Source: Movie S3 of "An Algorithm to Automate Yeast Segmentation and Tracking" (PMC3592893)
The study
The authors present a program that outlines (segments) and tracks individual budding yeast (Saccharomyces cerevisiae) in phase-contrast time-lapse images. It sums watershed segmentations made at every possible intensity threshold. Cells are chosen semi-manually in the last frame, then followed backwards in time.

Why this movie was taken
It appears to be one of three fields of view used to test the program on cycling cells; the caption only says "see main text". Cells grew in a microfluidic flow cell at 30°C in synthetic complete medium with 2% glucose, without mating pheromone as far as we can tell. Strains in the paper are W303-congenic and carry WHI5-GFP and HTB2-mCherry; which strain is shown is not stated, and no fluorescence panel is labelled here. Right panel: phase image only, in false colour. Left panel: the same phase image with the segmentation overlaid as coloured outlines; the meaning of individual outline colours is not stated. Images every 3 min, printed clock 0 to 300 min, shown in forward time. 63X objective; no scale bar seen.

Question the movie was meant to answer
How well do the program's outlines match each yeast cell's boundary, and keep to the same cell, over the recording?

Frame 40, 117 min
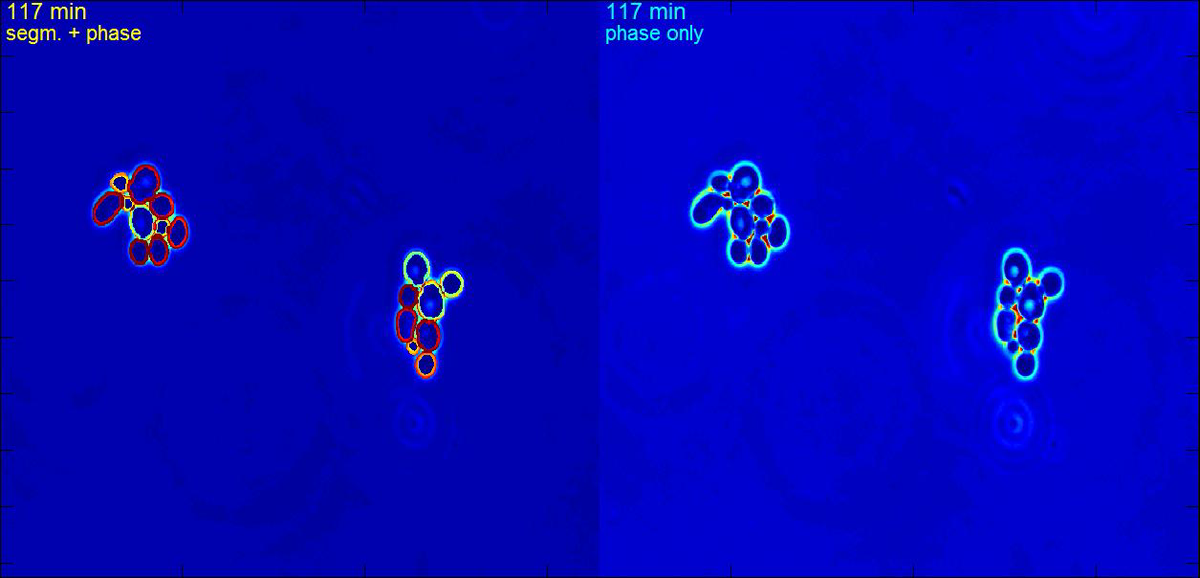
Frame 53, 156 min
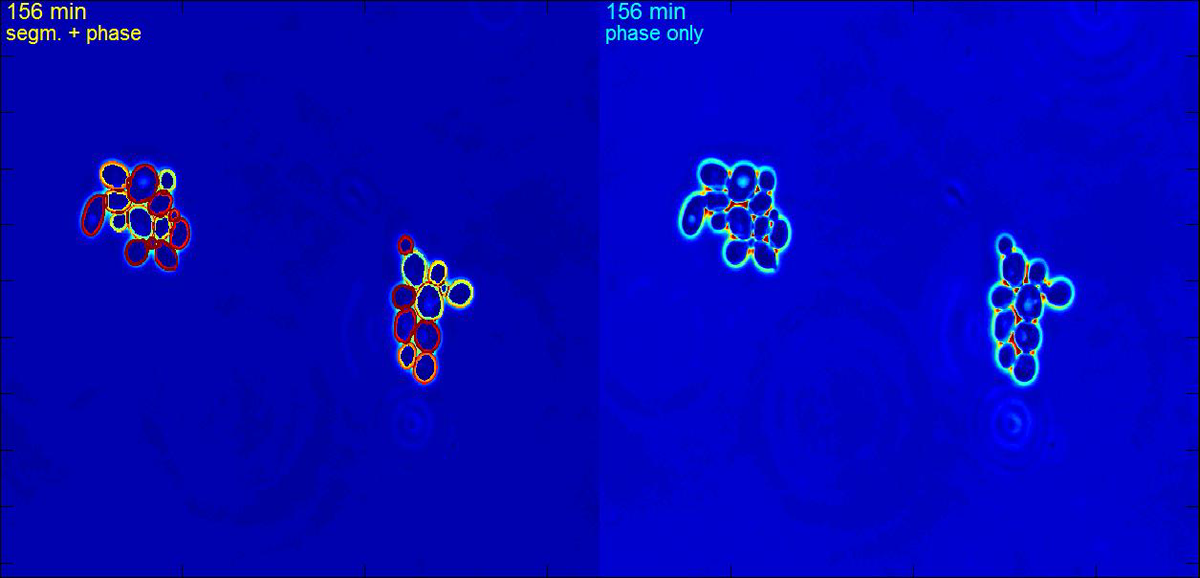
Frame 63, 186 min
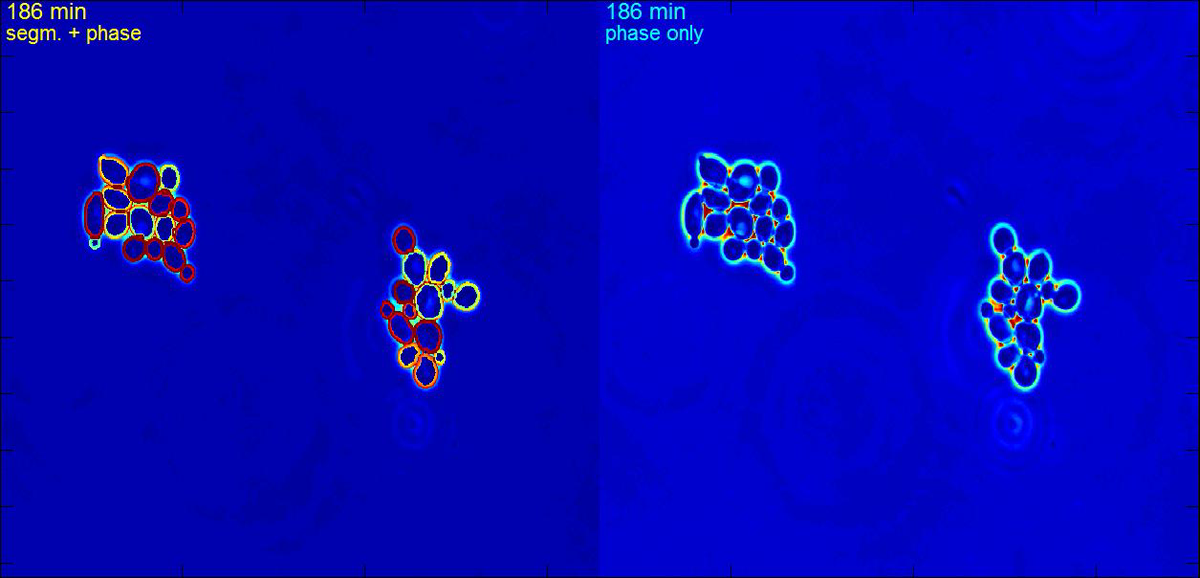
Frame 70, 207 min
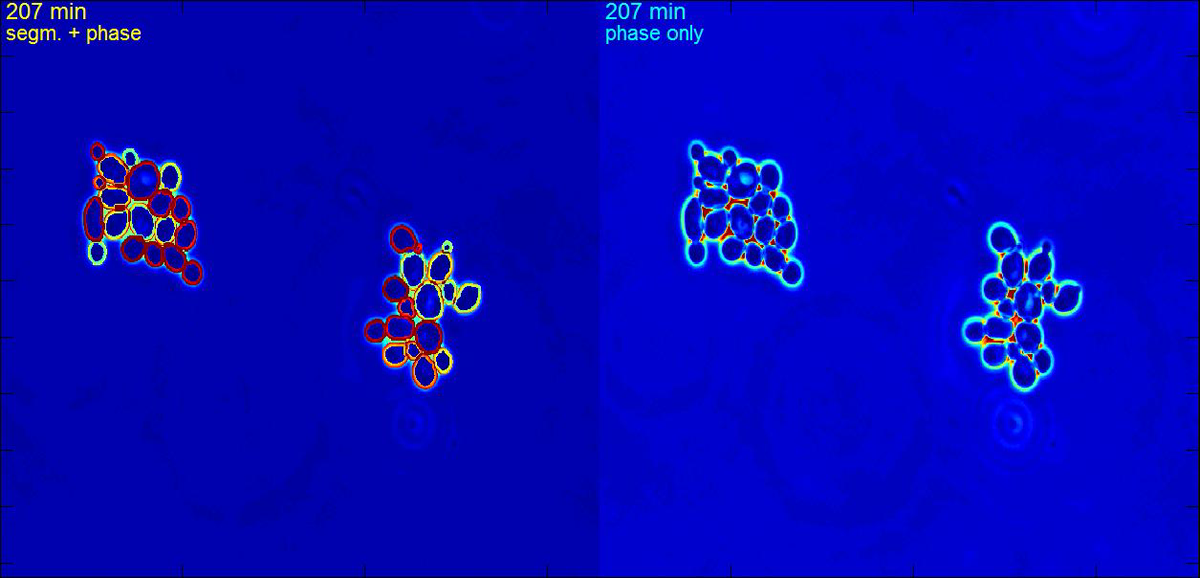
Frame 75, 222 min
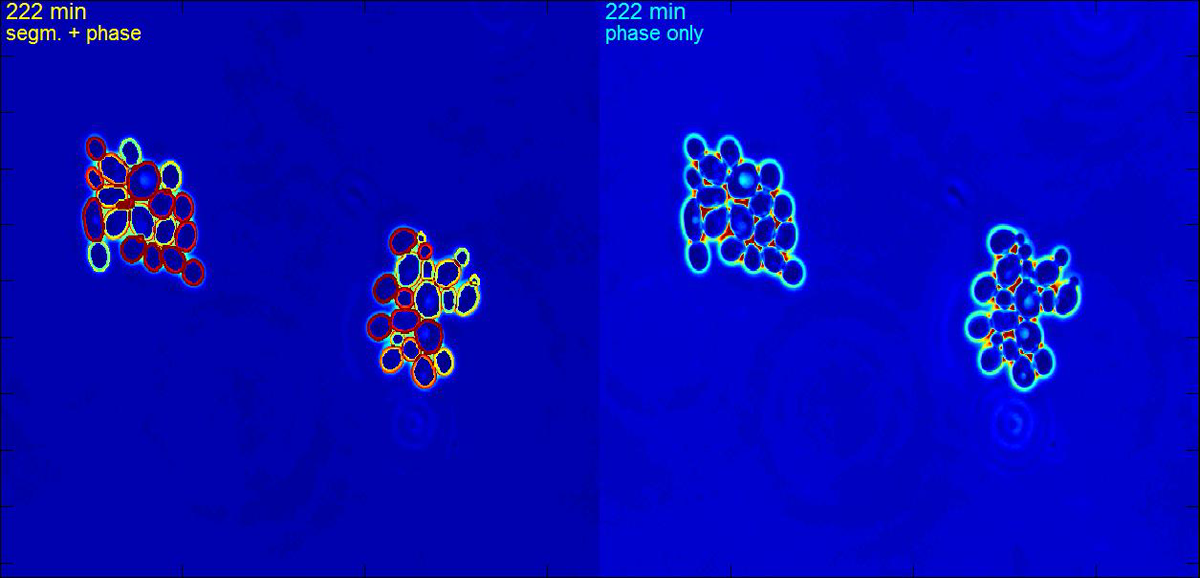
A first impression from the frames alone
Colony seems to fall progressively behind the count its own early cycle times predict. Frames/notes: early inter-bud intervals are about 70 min for mothers, and first daughters bud about 80-90 min after their own emergence. Inference: I propagated the five founders with 70 min for mothers and 85 min from emergence to first own bud for every new body. That gives roughly 20 bodies at 117 min, 40 at 207, 54 at 237 and mid-90s at 300. The noted counts are 18, about 36, about 45 and about 68, so the shortfall widens late. Later-born daughters may be smaller and need longer G1, some cells may rest, buds may be hidden in the interior, or the short early intervals may come from wrong parentage. The summary explains slow doubling by daughter G1, but the daughters it actually times are too fast for that explanation.

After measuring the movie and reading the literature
Yeast colony lags only an over-optimistic forecast
In one movie the colony ends with 68 cells and buds rather than the 96 forecast from its fastest early cycles, mostly because newborn cells vary widely in how long they take to bud; a modest later slowing of mother cells and one mother-bud pair that made no new buds may account for the rest.

Tests first. Whether mothers slow needs a lineage in the other movies, which was viewed but not scored. Whether daughter size causes the spread needs nuclear and Whi5 channels, absent here.

The first reader counted correctly: two small clusters grow to 68 cells and buds in 300 minutes, far short of what 70-minute mothers and 85-minute daughters would produce. I recounted the last frame (70 regions, two not cells) and rebuilt 63 bud emergences by backward tracking and visual correction. The count rises from 8 to 68, passing 18, 37 and 44 at the reader's checkpoints; the fixed rule gives 20, 41, 57 and 96.

That the colony falls progressively behind is only partly right. The count doubles every 98.5 minutes in the first half and every 95.9 in the second; births per body are lowest in the last quarter, but within error. What mainly fails is the forecast. From emergence to their own first bud, the 29 of 63 new bodies that budded took 61 to 141 minutes; allowing for the rest the median is 102, or 94 with other plausible parentage. Early-born intervals with their true spread predict 77 bodies (69-85), not 96. Pooled intervals, unchanged over time, predict 67 (59-75), though these come from the same movie and so show sufficiency only.

Since 68 falls just under the early-interval range, something else probably contributes. Mothers re-bud after a median of 70 minutes early and 87 later, and the last interval exceeds the first in 8 of 8 mothers with two or more. Against this, three of the eight are not monotonic, the right cluster alone gives p=0.09, and cut points were chosen afterwards. Interior-area doubling lengthens in this movie, S2 and one S1 cluster, but S1's footprint does not. Also, one mother and its bud from 120 minutes made no further bud while the mother grew 1.8-fold; arithmetically that costs about five bodies. Arrest is untested.

The source paper does not discuss cycle times, but its Figure 5A, a sorted birth-time plot of 263 cells, is effectively the pooled growth curve, with doublings of about 76 to 97 minutes by my eye reading. The nearest paper opened lists wild-type mother 87, daughter 112 and mass doubling 100 minutes, close to the pooled values here.

So the shortfall is mostly ordinary mother-daughter asymmetry with broad variation, seen through a forecast built on a few fast cells.

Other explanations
1. Real modest slowing of mothers (70 to 87 min median; last longer than first in 8 of 8). Against: intervals within a mother not independent, cut points chosen afterwards, about 9 late interior buds of ambiguous parentage, 3 of 8 not monotonic, right cluster alone p=0.09, births per body flat within error. As a minor contributor about 0.45. Cause untested (ageing, nutrients, crowding, light).
2. One non-budding pair (17/10). At the colony's rate two bodies at 120 min become about 7 by 300 min, so it may cost about 5 bodies (arithmetic). No rebudding is seen; continued attachment and arrest are untested. About 0.65 as contributor.
3. Hidden interior buds: dark bodies remain visible inside the monolayer; 1-2 may be missed. 28 missed: 0.02.
4. Wrong early parentage: alternative assignment changes median daughter time from 102 to 94 min and leaves the pooled simulation at 66.5. Not the main cause: 0.05.
5. Later-born daughters slower (89 versus 105 min): p 0.13-0.6 across cut points and parentages. Not shown, not excluded; 0.3.

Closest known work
Nearest opened: PMC4016136 (passages). It tabulates experimental single-cell data: wild type mother 87, daughter 112, mass doubling 100 min; cln3 mother 71, daughter 94, mass doubling 84 min. Same: slower daughters plus faster mothers give a doubling near 100 min, close to the pooled values here. Differs: cycle times rather than bud-emergence intervals, stage-averaged, no within-movie trend in what I read. What is left as new: only the possible within-movie lengthening of mother intervals and the single non-budding pair. PMC2756959 (opened at passages): daughter-specific size control and longer daughter G1; not a colony-count forecast. PMC5217116 (ODELAY) and PMC10371227 (BABY): abstracts only; method neighbours. PMC3658268: abstract only; mother-restricted division in low metal, unlike this movie where daughters do bud.

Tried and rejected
First segmentation over-split vacuoles (103 regions); replaced. A parallel run returned no output. Hidden buds as main cause: rejected by the final count. Wrong parentage: alternative lineage run, conclusion unchanged (that version contains one implausibly short 38-min mother interval). Progressive slowing of the count: not found in this movie. S2 founder intervals viewed but parentage too ambiguous to score, so mother slowing has no replicate.

